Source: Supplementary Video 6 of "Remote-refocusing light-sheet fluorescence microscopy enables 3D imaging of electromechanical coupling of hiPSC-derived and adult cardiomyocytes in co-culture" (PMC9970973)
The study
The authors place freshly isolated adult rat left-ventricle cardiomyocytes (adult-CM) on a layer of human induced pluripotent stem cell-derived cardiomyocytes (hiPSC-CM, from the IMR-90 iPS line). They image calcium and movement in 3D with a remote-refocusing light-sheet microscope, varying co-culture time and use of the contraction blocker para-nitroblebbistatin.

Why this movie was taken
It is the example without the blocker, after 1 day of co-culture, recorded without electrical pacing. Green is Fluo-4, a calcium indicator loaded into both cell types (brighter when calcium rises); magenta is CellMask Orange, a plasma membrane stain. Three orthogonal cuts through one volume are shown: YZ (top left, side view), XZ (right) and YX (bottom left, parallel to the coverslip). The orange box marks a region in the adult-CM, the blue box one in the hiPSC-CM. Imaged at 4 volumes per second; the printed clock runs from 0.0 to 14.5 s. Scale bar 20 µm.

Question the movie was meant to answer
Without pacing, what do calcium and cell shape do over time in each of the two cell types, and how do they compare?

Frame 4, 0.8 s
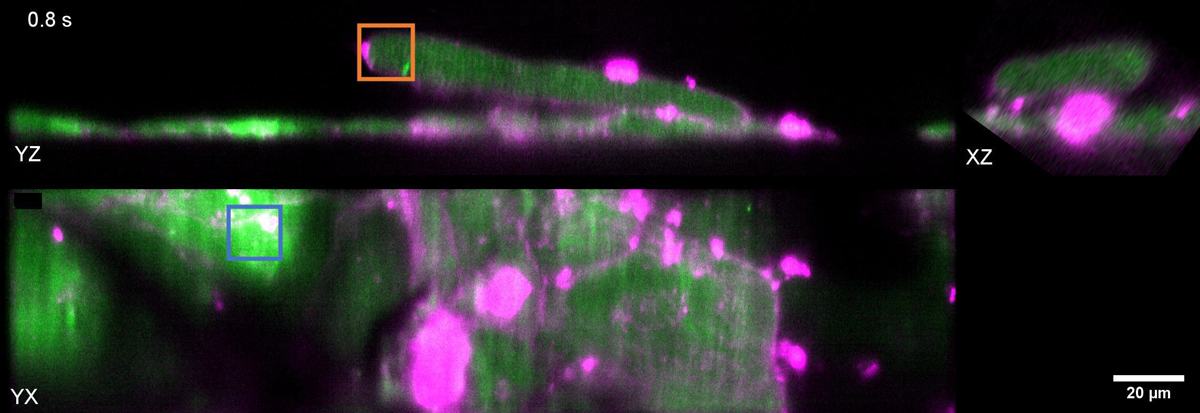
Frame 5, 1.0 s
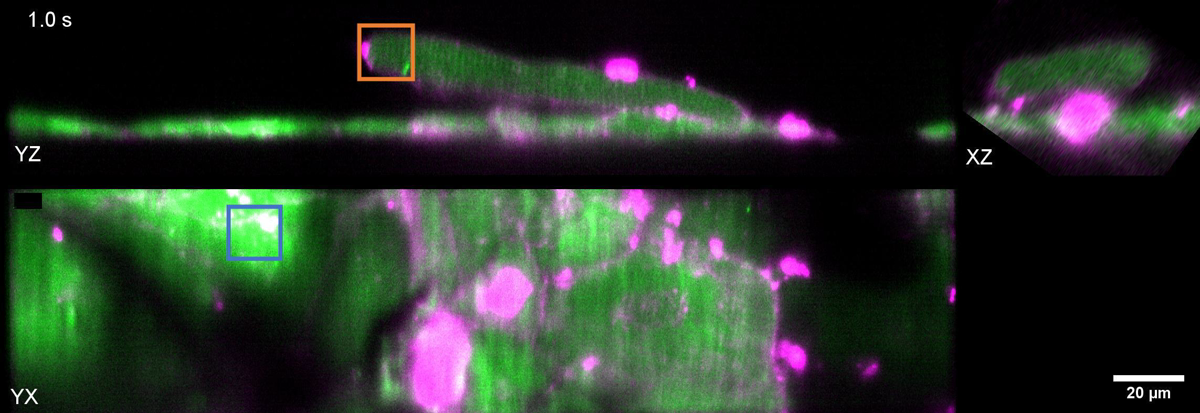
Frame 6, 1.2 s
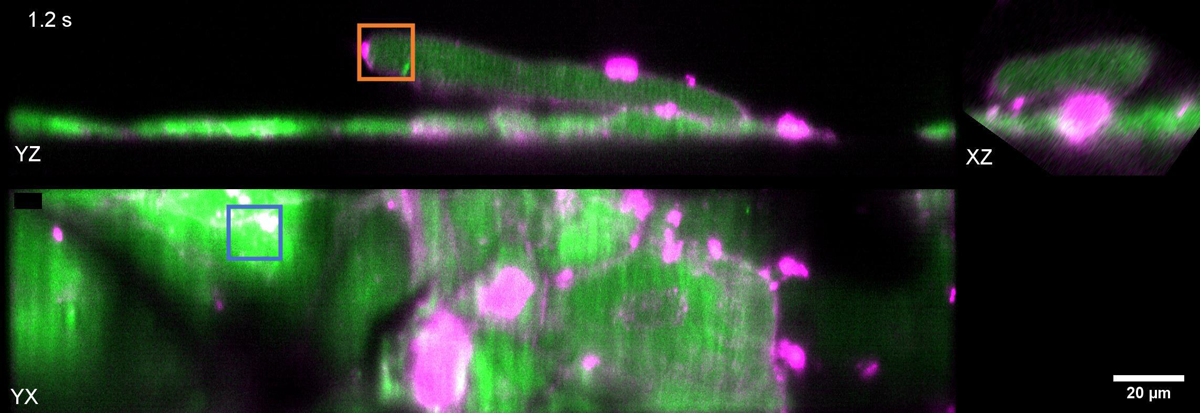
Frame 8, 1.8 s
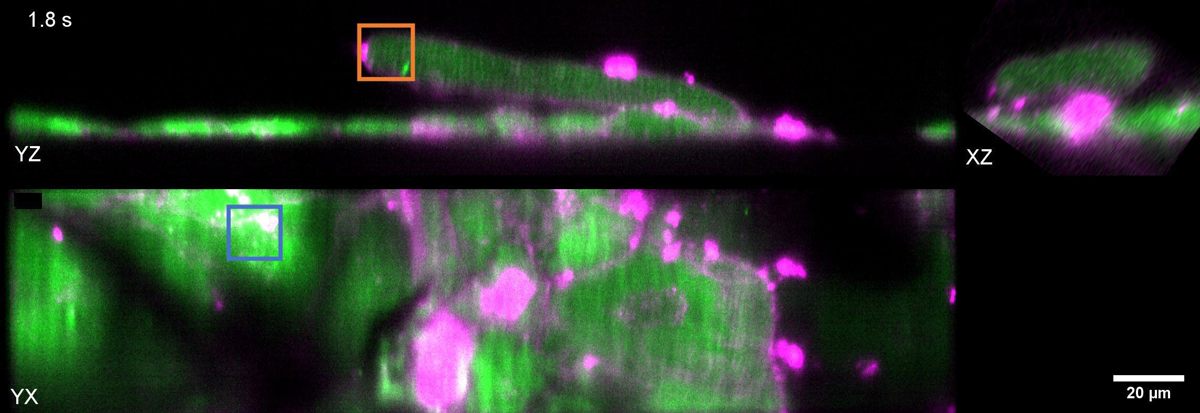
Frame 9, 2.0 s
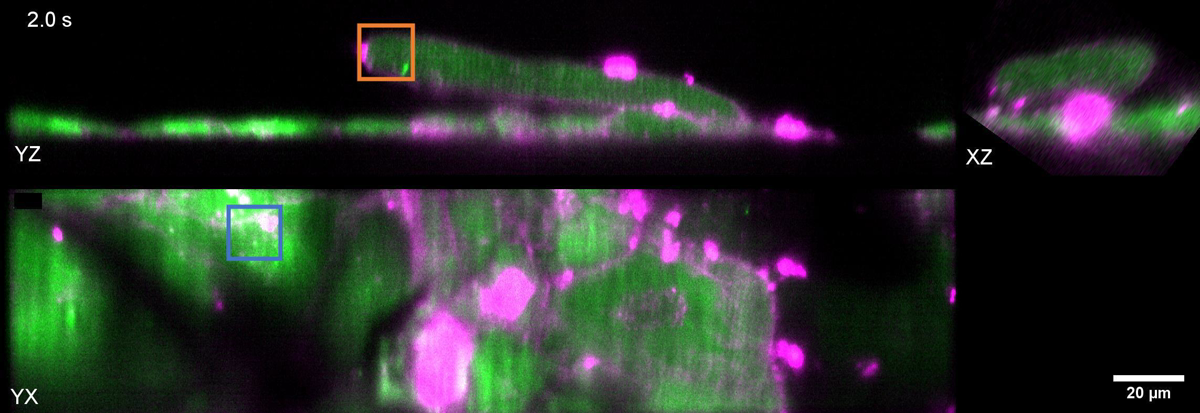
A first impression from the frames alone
The sheet moves the adult-CM at every beat without visibly exciting it. Seen: at all three beats the adult-CM slides bodily by about 0.3 to 0.5 µm and its lower end lifts by about 1 µm, then returns. Its length and banding do not change, and it shows no clear transient or delayed wave. Inference: mechanical contact after one day comes before effective electrical coupling, and a stretch or push of this size does not trigger calcium release. Alternatives: the wedged body may simply push the cell up with no real adhesion, or the adult-CM may have lost excitability. Both cell types share one volume, so the adult-CM also acts as a passive gauge of the movement beneath it.

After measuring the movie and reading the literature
Beating cell layer rocks a nearly silent heart cell
In one adult heart cell lying on beating stem-cell heart muscle, all three beats tilted the cell by about a micrometre, while its calcium signal changed only slightly, and part of its published calcium trace appears to come from the cell moving under a fixed measuring box.

Key tests are missing: no paced record of this cell, no raw volumes, no adult cell without contact, no junction markers. What follows is one cell and three beats.

The sheet fires three times, and each time the adult cell on it moves. A bead on it rises 0.7-1.0 µm and shifts 0.3-0.4 µm sideways; the contact spot under its low end rises 1.0-1.2 µm. These shifts are far above tracking noise, and distant specks stay nearly still. The first reader missed the geometry: lift is near zero at mid-left and largest toward the low end, while the raised tip dips, clearly in two of three beats. The rod see-saws by 0.6-0.9°. Sheet objects on either side of the contact converge by about 1 µm, and sheet calcium leads the lift by about half a second. I infer that the contracting sheet pivots a mostly passive rod. Against this, the fit finds about 0.5% shortening in all three beats, which out-of-plane motion may or may not explain.

Does the adult cell fire? The paper plots it as a synchronised transient in Fig. 6c. The drawn box in the movie gives a similar trace, with late peaks within 0.25 s of peak motion. Following the tip cuts the value at the late peak from 10% to 3% in beat 1 and from 15% to 9% in beat 2, but hardly in beat 3, and a motion-only prediction gives just 3-5%. So motion contributes; it does not explain everything. The motion-corrected rod still brightens 4-10% at all three beats, starting with the sheet and before the lift. It is stronger near the sheet, as leaked light would be, yet nearby empty space brightens less than the cell does. I cannot separate leaked light from a weak true rise. Clear transients elsewhere measure 60-80% and about 300%; an uncoupled adult cell steps about 3%.

The motion is therefore confirmed and the silence only partly. That mechanical contact precedes electrical coupling is not shown: pushing by the wedged body, poor excitability and weak coupling all remain. Nor is there a stretch threshold, since the rod is tilted with very little strain. None of three independent samples showed the same see-saw. The paper's NBleb comparison already argues against mechanical triggering.

Motion artefact in beating heart tissue is well known (PMC7264405). New is only this case. The deciding checks are a tip-following region on the raw volume, sheet-light subtraction, and the paced recording of this field.

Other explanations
1. Weak but real coupled calcium rise, about 45%. For: 4-10% at 3 of 3 beats, onset with sheet calcium and before movement, and the cell brightens by 2-10 counts where empty space gives 0.3-1; the paper calls it synchronised. Against: stronger near the sheet; far below the transients found in Video 8 (60-80%) and Video 10 (about 300%); an uncoupled adult-CM in Video 10 steps about 3% at its 1 event. Black clipping could hide leaked light in empty space.
2. Small active contraction, about 12%. For: about 0.5% apparent shortening in 3 of 3 beats. Against: period within 1%, motion mainly rotation. In Video 10 an adult-CM with a large transient moved its tip only 0.2-0.5 µm, so little shortening is weak evidence against firing.
3. The wedged body pushes the rod up with no adhesion: not excluded. Leftward drag is compatible with friction, weight or attachment.
4. Lost or poor excitability: not excluded; the paced record of this field is not among the movies.
5. Drift, focus or stage motion: rejected; far specks move about 0.1 µm and sheet objects move in opposite directions.
6. Stretch-driven stepwise rise of the baseline: not supported. A cubic drift fitted the green signal better than line-plus-steps in both rod halves, but the comparison is uneven (cubic against linear), and the magenta channel preferred steps. Smooth drift is thus not proved either.

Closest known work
PMC9970973 (opened) is nearest: same recording, read as synchronised calcium; reports an uncoupled adult-CM near the sheet in another field. Left as new: the measured passive see-saw of this one adult-CM, and evidence that motion enters its published trace.
PMC7264405 (opened, passages): motion artefacts in beating rabbit hearts, reduced by tracking in a co-moving frame and by ratiometry. Same class of artefact; whole hearts, voltage dye, no co-culture.
PMC5754453 (opened, passages): contraction and Fluo-4 calcium in stem-cell cardiomyocytes; contraction starts after calcium, as in this sheet; no passive partner cell.
PMC5007543 (opened, passages): mouse cardiomyocytes stretched 10% with calcium measured; far more deformation than here.
PMC10952556 (opened, word search found no match; abstract used): motion artefact in optical mapping.
PMC5797104 (abstract only): cardiomyocytes entrained by a moving probe, the opposite outcome.
The earlier iPSC/primary cardiomyocyte coupling study cited by the paper was searched for and not found, so absence from print is not established.

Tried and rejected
Two scripts failed and were redone. Interior tracking windows at x=640 and 690 diverged on repetitive banding and were discarded. Short-window band periods too noisy in beats. The first box window for the tip included the static orange border, so its 0.3-0.6 µm dip is not used. Beat-locked baseline steps: not preferred in green, preferred in magenta, unequal models. Bead as leak gauge: +2.3-2.6 counts against 4-10 in the cell, inconclusive because the bead is saturated in magenta. Video 4 tip tracks are dominated by brightness change. My earlier wording that the late peak disappears in the tip-following box was too strong: it does so clearly in 1 of 3 beats.

